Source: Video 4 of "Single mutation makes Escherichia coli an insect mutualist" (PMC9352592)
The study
The authors repeatedly passage E. coli through the gut symbiotic organ of the stinkbug Plautia stali, selecting by host growth or body colour, and compare passaged bacteria with the starting strains. Starting strains are ΔmutS (hypermutating, no DNA mismatch repair) and ΔintS (control with the normal mutation rate).

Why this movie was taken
It is part of the description of bacterial traits outside the insect. Living cells were put in a PDMS microfluidic device with observation channels 9 µm wide and imaged by phase contrast with a 100× objective; there is no fluorescent marker and grey levels are not a reporter. Five channels are shown side by side, each with the authors' category label printed at the bottom. By the matching still figure, the strains from left to right should be ΔintS, ΔmutS, CmL05, CmL05 (colour-selected line) and GmL07 (growth-selected line); the movie does not print strain names. One frame every 3 min; printed clock (h:min) runs 00:00 to 22:03. Scale bar 5 µm.

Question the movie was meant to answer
What shape do the cells have in each channel, how do they grow and divide, and does this change over time?

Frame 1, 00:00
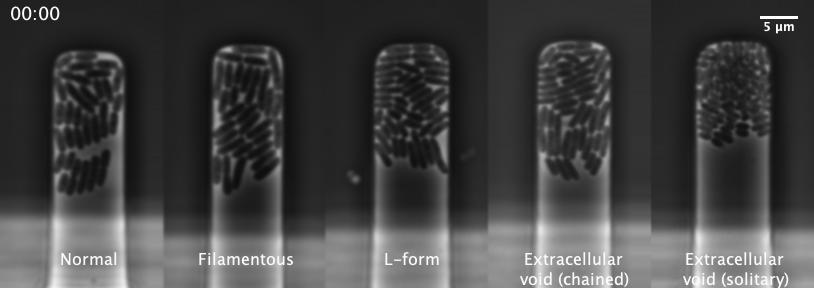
Each channel holds a small clonal crowd of E. coli, fed by diffusion from the open end, where surplus cells can be pushed out into the medium. E. coli normally elongates by inserting new peptidoglycan along its side wall, guided by MreB, and then divides at mid-cell where FtsZ assembles a ring, so balanced growth keeps rod size constant. The experiment asks whether that balance holds over 22 h in the control, its mismatch-repair-deficient counterpart and the insect-passaged lines derived from hypermutating stock. The labels name the authors' categories; filaments, wall-deficient L-form-like cells and extracellular voids are not yet evident.

At the start, all five populations sit against the closed end with free space ahead of them. In the first four channels the cells are intact-looking, phase-dark rods, roughly 2–4 µm long, often aligned side by side as packed rods tend to be. The ΔintS and ΔmutS rods look alike, so losing mismatch repair has no obvious effect on shape here. The GmL07 cells instead appear shorter and more tightly packed, grain-like toward the closed end; they may be genuinely small, or partly tilted and seen end-on. Growth rates cannot be compared yet, because one frame shows only unequal starting occupancy.

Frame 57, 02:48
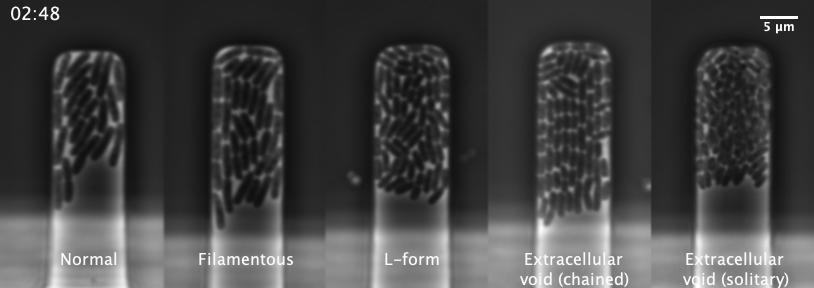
All five populations are growing, and once they approach the mouth they shed about as many cells as they make. The packed rods change neighbours and orientation repeatedly, as expected when each cell elongates, divides and pushes on the next. Cells move toward the mouth faster the farther they lie from the closed end, and this stretching corresponds to a doubling time of very roughly 35 min in ΔmutS and 40–55 min in the others. ΔmutS reaches its mouth by about 00:21 and falls back; the ΔintS front surges and retreats, with stray cells near its mouth, so surplus cells are probably swept into the medium. GmL07 gains about 5 µm, mostly in the first hour. Chained-category CmL05 gains about as much, and L-form-category CmL05 slightly less.

Size control holds in ΔintS and ΔmutS, whose rods remain a few micrometres long with no filaments. CmL05 cells in the third channel now look shorter, possibly from dividing sooner as nutrients become limiting, while the chained-category CmL05 rods have lined up in files along the channel. Confinement alone can align rods, so this does not show failed separation. GmL07 cells stay short even at the loose front, where they lie flat, favouring genuinely small size over tilting.

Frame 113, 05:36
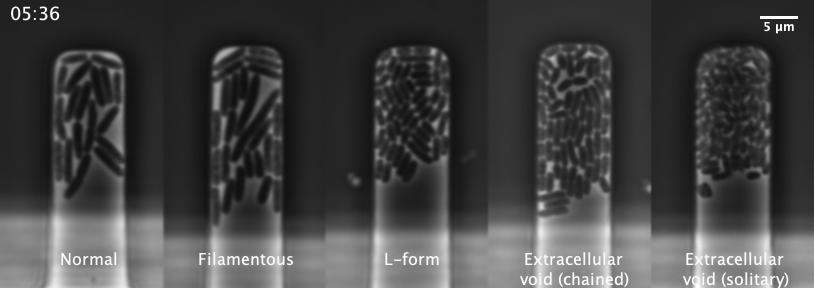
A clear void forms deep inside GmL07 and travels out with the crowd. A pale slit near the closed end at 03:00 widens by 03:12 into a pocket around a single dark body, which fades after 03:24. The pocket, about 3 µm across, is carried toward the mouth for most of an hour before it opens onto the front at about 04:00 and its borders repack. It is therefore a persistent space around one cell; secreted material could hold neighbours off, and the fading suggests the cell lysed or left focus.

Chained-category CmL05 starts its own void. A cell near the closed end borders clear space from about 04:15, divides by 05:18–05:21 and remains as a haloed end-to-end pair at 05:36, while rods ahead of it stay packed in files.

The crowds otherwise cycle between growth and loss. ΔintS spills rods through the mouth by about 04:12 and has lost much of that crowd by 05:09; L-form-category CmL05 peaks near 04:39, drops, then regains ground by 05:36, weakening my idea that nutrient limitation keeps its cells short. ΔintS keeps its rod size. One ΔmutS body reaches roughly 9–10 µm by 05:30–05:36, about twice its neighbours, so filamentation may be starting. No wall-deficient swelling is evident.

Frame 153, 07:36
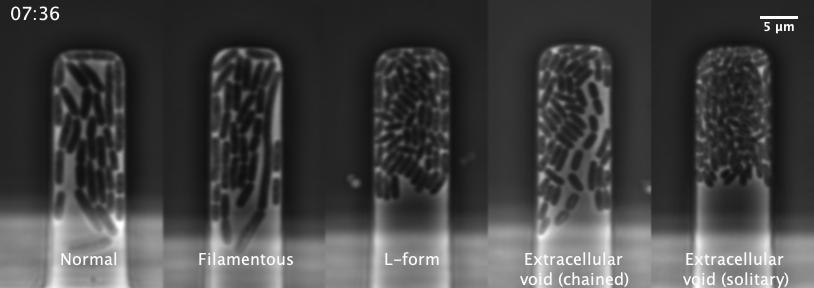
A void-forming lineage is expanding in the chained-category CmL05 channel. The haloed pair of 05:36 becomes four cells by about 06:20 and a file of roughly eight by 07:36, still surrounded by clear space while neighbours stay packed. Doubling about once an hour matches the expansion of its crowd, so these are normally growing daughters that stay loosely in line and carry the space with them. They may secrete a hydrated, phase-transparent capsule that holds neighbours off; mutation or altered expression could explain it. Gaps among ΔintS rods, by contrast, close or shift.

ΔmutS produces a filament. A smooth body about 12 µm long at 06:21 reaches about 16 µm by 06:48, and by 07:33–07:36 a curved body of roughly 15–20 µm runs along the crowd, several times the length of its neighbours. Elongation has outrun division, although a kink near its mouthward end may mark a junction and other faint septa could be hidden. The crowd overflows its channel around 06:15–07:15.

GmL07 opens a pocket some 3 µm across between 05:48 and 05:51, with no clear cell inside; it breaks through to the mouth at 06:00 and is gone by 06:03. So sudden an opening suggests cells slipping apart. ΔintS keeps its rod size, and L-form-category CmL05 stays walled-looking.

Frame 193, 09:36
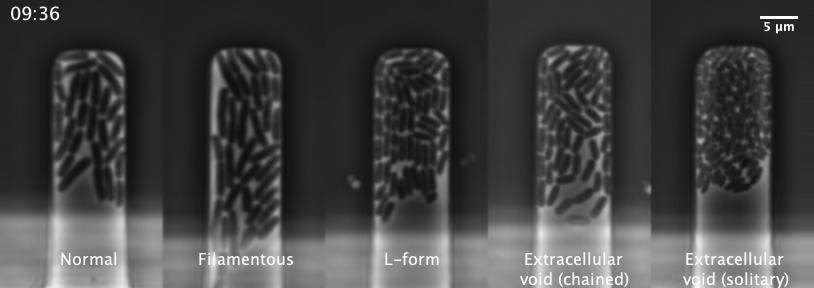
The chained-category CmL05 lineage keeps its void through both crowding and release. As the crowd swells and overflows by 08:15, the clear space narrows to a strip between the file and one wall, and only a remnant is left at 08:36. It does not vanish: once cells are lost at the front, the same line of short cells lies in an open strip again by 08:45, and by 09:09–09:36 a broad clear zone separates its members. A soft, compressible capsule fits this behaviour, since packing squeezes the space and release restores it around the same file. Room left by departing neighbours probably adds to the width, so how much space the cells themselves create stays uncertain.

ΔmutS loses its filament through the mouth by 07:57 and then refills with ordinary rods, so the filament leaves no filamentous lineage behind. ΔintS sheds much of its crowd by 08:15; one long rod at its front develops a waist by 08:57, probably dividing at mid-cell. L-form-category CmL05 forms neat ranks at 09:15, still walled-looking. GmL07 stays put, with more clear specks between its cells and plumper cells at the front by 09:36, possibly early spacing or a focus effect.

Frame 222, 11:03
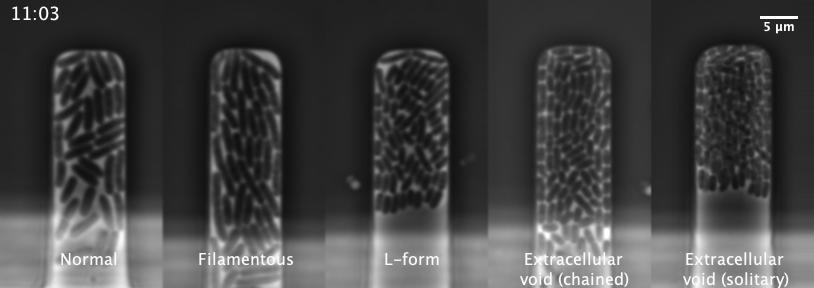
Growth carries the void-bearing cells of chained-category CmL05 out of the channel. Spaced cells advance through the mouth by 09:51–10:18, and a group of short, separated cells still fills the middle of the crowd at about 10:09–10:18 before moving toward the mouth in turn. Closely packed rods from the closed end take their place by 10:33–11:03, with the looser cells confined to the mouthward part. The void therefore disappears mainly because its lineage is displaced, not because its cells are seen to lose it. Narrow, fairly even pale seams remain between the other cells; a thin, compressible capsule could cause these, but so could phase halos around smaller cells.

ΔintS rods refill to the mouth by about 10:18, then loosen and turn across the channel as cells leave, keeping their size. ΔmutS stays full and increasingly aligned, its rods long but showing no clear filament. L-form-category CmL05 loses and regains its front without wall-deficient swelling.

GmL07 sheds its plump front cells by 09:51 and its bright specks fade, so I no longer read those as early spacing. Its front hardly advances overall, while stray cells near the mouth at 10:48 suggest that loss offsets growth.

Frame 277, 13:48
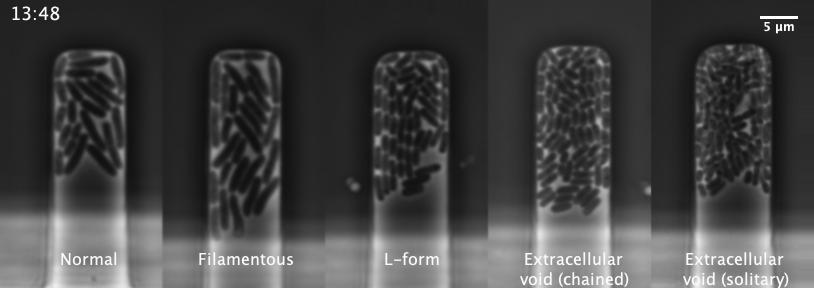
GmL07 changes texture and opens another void. Its grain-like crowd stays dense until about 12:54 and pushes its front out by roughly 2 µm by 13:21. At that moment a clear pocket appears near the closed end, and it is carried toward the mouth, still open, through 13:48, bordered by distinct, clearly rod-like cells. Like the pocket of 03:00 it begins deep and moves with its cells, which fits material that holds neighbours apart; rods bridging a gap in a looser crowd could do the same. The rods also suggest that tight, overlapping packing exaggerated the small size I reported.

Chained-category CmL05 overflows until 11:57, collapses by 12:24 to leave a few isolated short cells at its front, refills to the mouth by 12:54 and retreats again by 13:48. Its pale seams survive this turnover, but no wide void stays with a particular file.

ΔintS spills rods until 12:24, then sheds much of its crowd; ΔmutS thins more gently. Both remain rods without filaments, and L-form-category CmL05 still looks walled.

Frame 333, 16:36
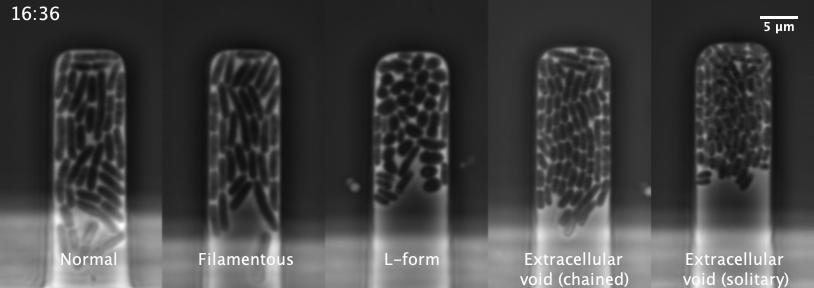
A shape change is sweeping CmL05 in the L-form-category channel: cells lose rod form yet keep growing. Cells in both corners of the closed end, and an oval farther along one side, widen from about 14:27, becoming plump and tapered by 14:45–14:51. Rounded cells fill much of that end by 15:39, and by 16:36 plump, nearly round cells occupy most of the crowd while rods persist mainly at the front and along the walls. Their greater width argues against rods simply seen end-on, and their dark interiors suggest retained cytoplasm rather than lysis. Several sites changing within about 20 min could be relatives sharing one mutation, or neighbours converting together; rods alongside keep their shape. Wall loss would cause rounding, but so would failure of MreB-guided elongation with the wall intact; phase contrast cannot separate these.

GmL07's pocket persists for over an hour, opening onto the front at about 14:27–14:30. A rounder one beside a dark body appears by 14:57 and breaks open by 15:03. Chained-category CmL05 forms orderly files around 15:39–16:09, still separated by pale seams, without a wide void. ΔintS and ΔmutS turn over as rods, with no convincing filaments.

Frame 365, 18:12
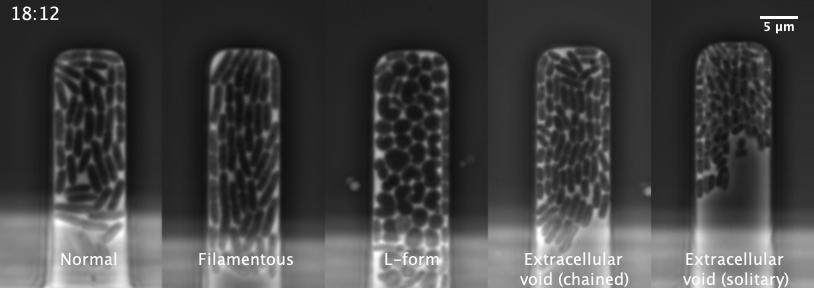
The round CmL05 cells have displaced most of the rods and go on multiplying, so this is viable growth without rod shape rather than a dying swell. Rods are scarce at the front by 16:51, and the round crowd advances steadily to the mouth by about 17:18. Slim rods remain in a file along one wall and in small groups between round cells. This favours an inherited change in some cells over a response of all cells to shared conditions. By 18:12 many cells have widened to roughly 2–3 µm, and several are notched or kidney-shaped. Notches on one side suggest division by a one-sided furrow; irregular division of wall-deficient cells is still possible. One cell near the mouth pales at about 18:00–18:12, probably lysing.

GmL07 makes its clearest void. A pocket appears deep in the crowd by 17:15, moves toward the mouth and widens to about 3 µm while enclosing one to three small dark bodies. It stays enclosed for nearly an hour, until the front on that side breaks away at 18:12. Growth around secreted material is a good fit, though unproven.

Chained-category CmL05 spills and refills with its pale seams intact. ΔintS keeps its rods; ΔmutS packs into long files, where hidden septa make true filaments hard to judge.

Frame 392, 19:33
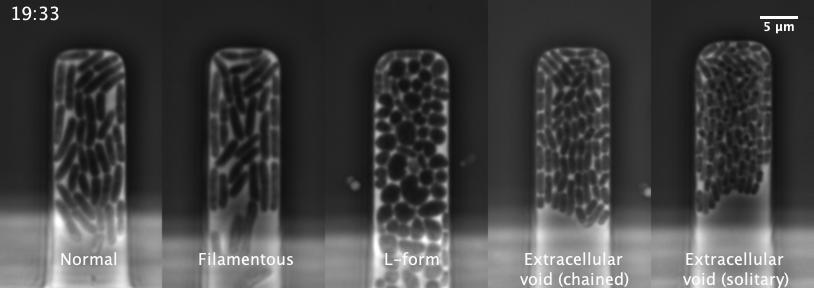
CmL05 keeps growing as round cells, but its control of size is loosening. Notched cells still appear through 19:06, while by 19:33 small cells of roughly 1.5 µm sit beside swollen ones exceeding 3 µm. Unequal furrowing, or division lagging behind growth, would produce that spread whether or not a wall remains. One of the largest cells gains a notch on one side by 19:27–19:33. Beside the large cells a small area turns pale and mottled from about 19:06 and lasts through 19:33; it may be a lysed cell, as fragile spheres would risk. Slim rods still lie along one wall.

GmL07 refills its depleted side, slowly advancing about 5 µm there, and stays densely packed without large pockets. The void of 17:15–18:12 left with the cells lost at the front, so its absence now does not tell us whether secreted material made it.

ΔmutS loosens by 18:39, refills, then sheds its front again. Once turned across the channel, its long files resolve mostly into separate rods; a longer body at 19:06–19:18 could be a dividing pair. ΔintS turns over similarly, and chained-category CmL05 balances growth against loss with its narrow seams intact.

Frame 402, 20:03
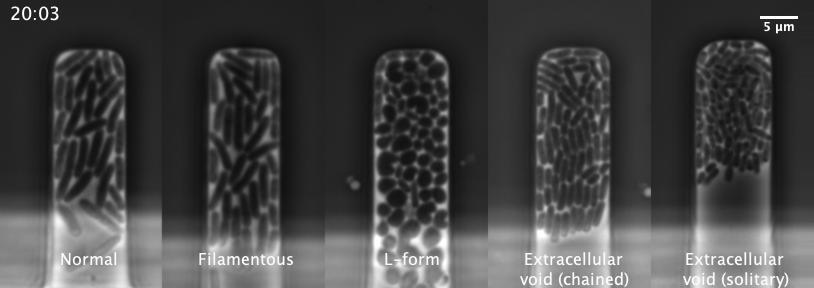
A giant CmL05 cell divides by furrowing from one side. Over 3 µm across and notched at 19:33, it becomes C-shaped by 19:39–19:54 as the cleft deepens, is joined by only a narrow bridge at about 19:57, and lies as two lobes by 20:00, one of them moving out through the mouth. Some 30 min from notch to separation shows that even the most swollen cells can still divide. Whether septal wall or only membrane closes the cleft cannot be seen. The pale, mottled patch is a separate body: it travels behind the giant through the whole interval without merging and is still there at 20:03, as a ghost carried along by growth would be. A slim rod lies beside it, among round cells. Crowd-wide, fewer cells exceed 3 µm, so division and loss through the mouth are limiting the swelling I described.

Chained-category CmL05 reaches the mouth at 19:42, loses about 4 µm of its front by 19:48, then regrows in neat ranks with its seams still narrow. GmL07 gives back much of its recent advance, mainly as cells leave its longer side. ΔintS sheds and loosens while ΔmutS refills; both remain separate rods without filaments.

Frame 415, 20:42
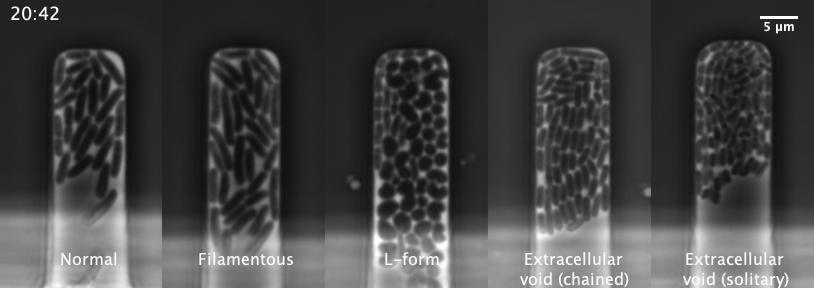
ΔintS gives the clearest growth-and-loss cycle of this interval. Its rods multiply past the mouth by 20:15, most of that overhang is gone by 20:24, and by 20:42 the loose front has receded several micrometres. So abrupt a loss implies cells leaving, probably swept out by flow, rather than slowed growth; the remaining rods keep their size. ΔmutS thins at its mouth around 20:24–20:30, then refills with separate rods.

CmL05's round cells hold the channel to the mouth, and the suspected ghost has reached the mouth and is gone by about 20:15. Notched and peanut-shaped cells suggest continuing division, though touching neighbours could mimic these. Narrow, fainter bodies along the wall near the closed end, and a slim one between round cells, are probably the surviving rods.

GmL07's crowd loosens from 20:30, with pale spaces between more distinct cells while its front moves little. These spaces are shared between neighbours and shift within minutes, unlike the enclosed pocket of 17:15–18:12, so rearrangement is the simpler explanation here. Chained-category CmL05 dips and regrows, its seams intact.

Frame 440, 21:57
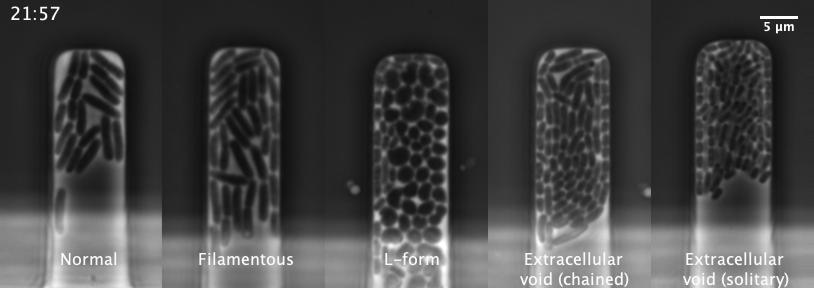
ΔintS now shows that a crowd can open clear gaps without any sign of cell-specific spacing. Its rods grow to the mouth by 21:18, then lose several micrometres of front by 21:33. The survivors tilt into loose triangles, and those gaps keep moving as rods elongate and turn through 21:57. Stiff rods leave such spaces once growth pressure is released. They differ from GmL07's earlier enclosed pockets, which began deep in a packed crowd and travelled with it. GmL07's present spaces are of the ordinary kind: its loosened crowd repacks by 21:06, sheds spaced cells near the mouth at 21:18, and shows distinct rods with pale spaces again at 21:57.

CmL05's round cells keep the channel full with little change in their size spread, so the round state remains stable and viable. Slim bodies persist along one wall, supporting a few surviving rods.

Chained-category CmL05 overflows, loses roughly 4 µm by 21:06 and spills again by 21:45, seams intact. ΔmutS turns over similarly; a body about 6 µm long lying across its mouth at 21:18 is soon lost and may be a dividing pair.

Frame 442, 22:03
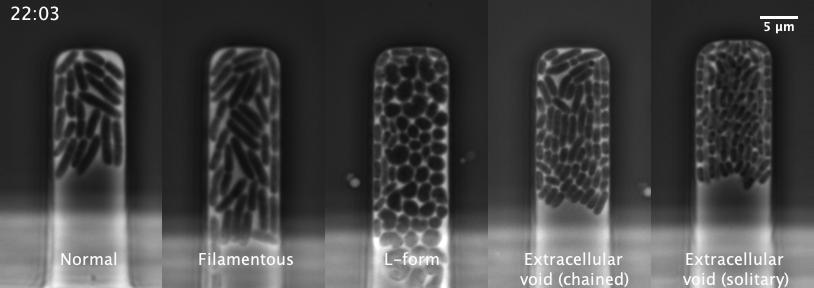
CmL05's round cells are probably still dividing by uneven furrowing as the record ends. In a row near the mouth, one nearly round cell becomes heart-shaped by 22:00 and two-lobed by 22:03, while a larger neighbour gains a notch. Neither separation is completed in view, but the giant of 19:33–20:00 followed the same course to two lobes. Slim, rod-like cells remain distinct in a file along one wall, and one tilts between round cells. Rods and round cells coexisting within micrometres suggests an inherited state more than a shared response to medium, though whether the round cells lack a wall remains unknown.

Chained-category CmL05 drops its front by several micrometres within 3 min, clearly by cell loss, then starts to refill with its seams intact. ΔintS and ΔmutS rods turn and close their gaps, and no ΔmutS filament is present. GmL07 loses its projecting edge and repacks, without an enclosed void.

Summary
Each channel holds a crowd in which E. coli cells grow, divide and push neighbours toward the open mouth. Surplus cells leave abruptly, probably swept out by flow, and survivors near the closed end reseed the channel. ΔintS repeats this cycle for 22 h as ordinary rods. ΔmutS does too, apart from a filament that grows from about 12 µm at 06:21 to roughly 15–20 µm at 07:36 and is lost by 07:57. In chained-category CmL05 one haloed cell (about 04:15) becomes a file of two, four and about eight cells by 07:36, keeping a clear void until its lineage is pushed out by about 10:30. L-form-category CmL05 changes most: cells widen near the closed end from 14:27, round cells dominate by 16:36 and reach the mouth by about 17:18. They keep multiplying, some exceeding 3 µm, and one giant furrows from one side into two lobes (19:33–20:00); a few slim rods persist to 22:03. GmL07 stays small and densely packed, opening enclosed pockets that travel to its front (03:00–04:00, 13:21–14:30, 17:15–18:12).

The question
The movie largely answers this. L-form-category CmL05 changes from rods (00:00, 07:36) to growing round cells (16:36, 20:03, 22:03); this shows loss of rod shape, not loss of the wall. ΔintS keeps normal rods. ΔmutS shows one long filament (07:36) that founds no lasting lineage. Chained-category CmL05 supports its label through the dividing file in its void (05:36, 07:36, 09:36). GmL07 supports the solitary-void label with pockets around one or a few bodies (18:00). These void and filament states are transient and carried by few cells. The stretching of each crowd gives rough mean doubling times of 45 min (ΔmutS), 50 min (GmL07) and about 60 min (ΔintS and both CmL05 channels), slowing to about 75 min once CmL05 is round. One channel per category cannot establish strain differences.

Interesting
1. Round CmL05 cells arise at several sites within about 20 min and take over within hours, while some rods survive. A heritable change shared by relatives fits; conversion of neighbours is possible. In other work, wall-less E. coli L-forms are ameba-like and are grown under osmotic protection without oxygen, whereas cells making wall only at the septum become uniformly oval (PMC11589767). The smooth, furrowing round cells here may therefore retain some wall. I am confident of the takeover, less of its cause. Lineage tracking, sequencing of recovered round cells and rods, fluorescent D-amino acid labelling and osmotic shock would test inheritance and wall state.

2. Chained-category CmL05's void follows one lineage through about three divisions, narrows under crowding and reopens on release. A compressible capsule would do this. Confidence is moderate, because departing neighbours also make room. Negative staining, capsule-gene deletion and lineage tracking at low density would test it.

3. GmL07's front stalls short of the mouth although its crowd expands about as fast as the others. Slow growth is thus not the reason in this channel; cells must leave sooner, perhaps because small cells detach easily. In the companion chamber movie a GmL07 colony grows more slowly than the controls, so conditions may matter. I am confident of the stall and expansion, unsure why. Varied flow, membrane labelling and single-cell growth rates would help.

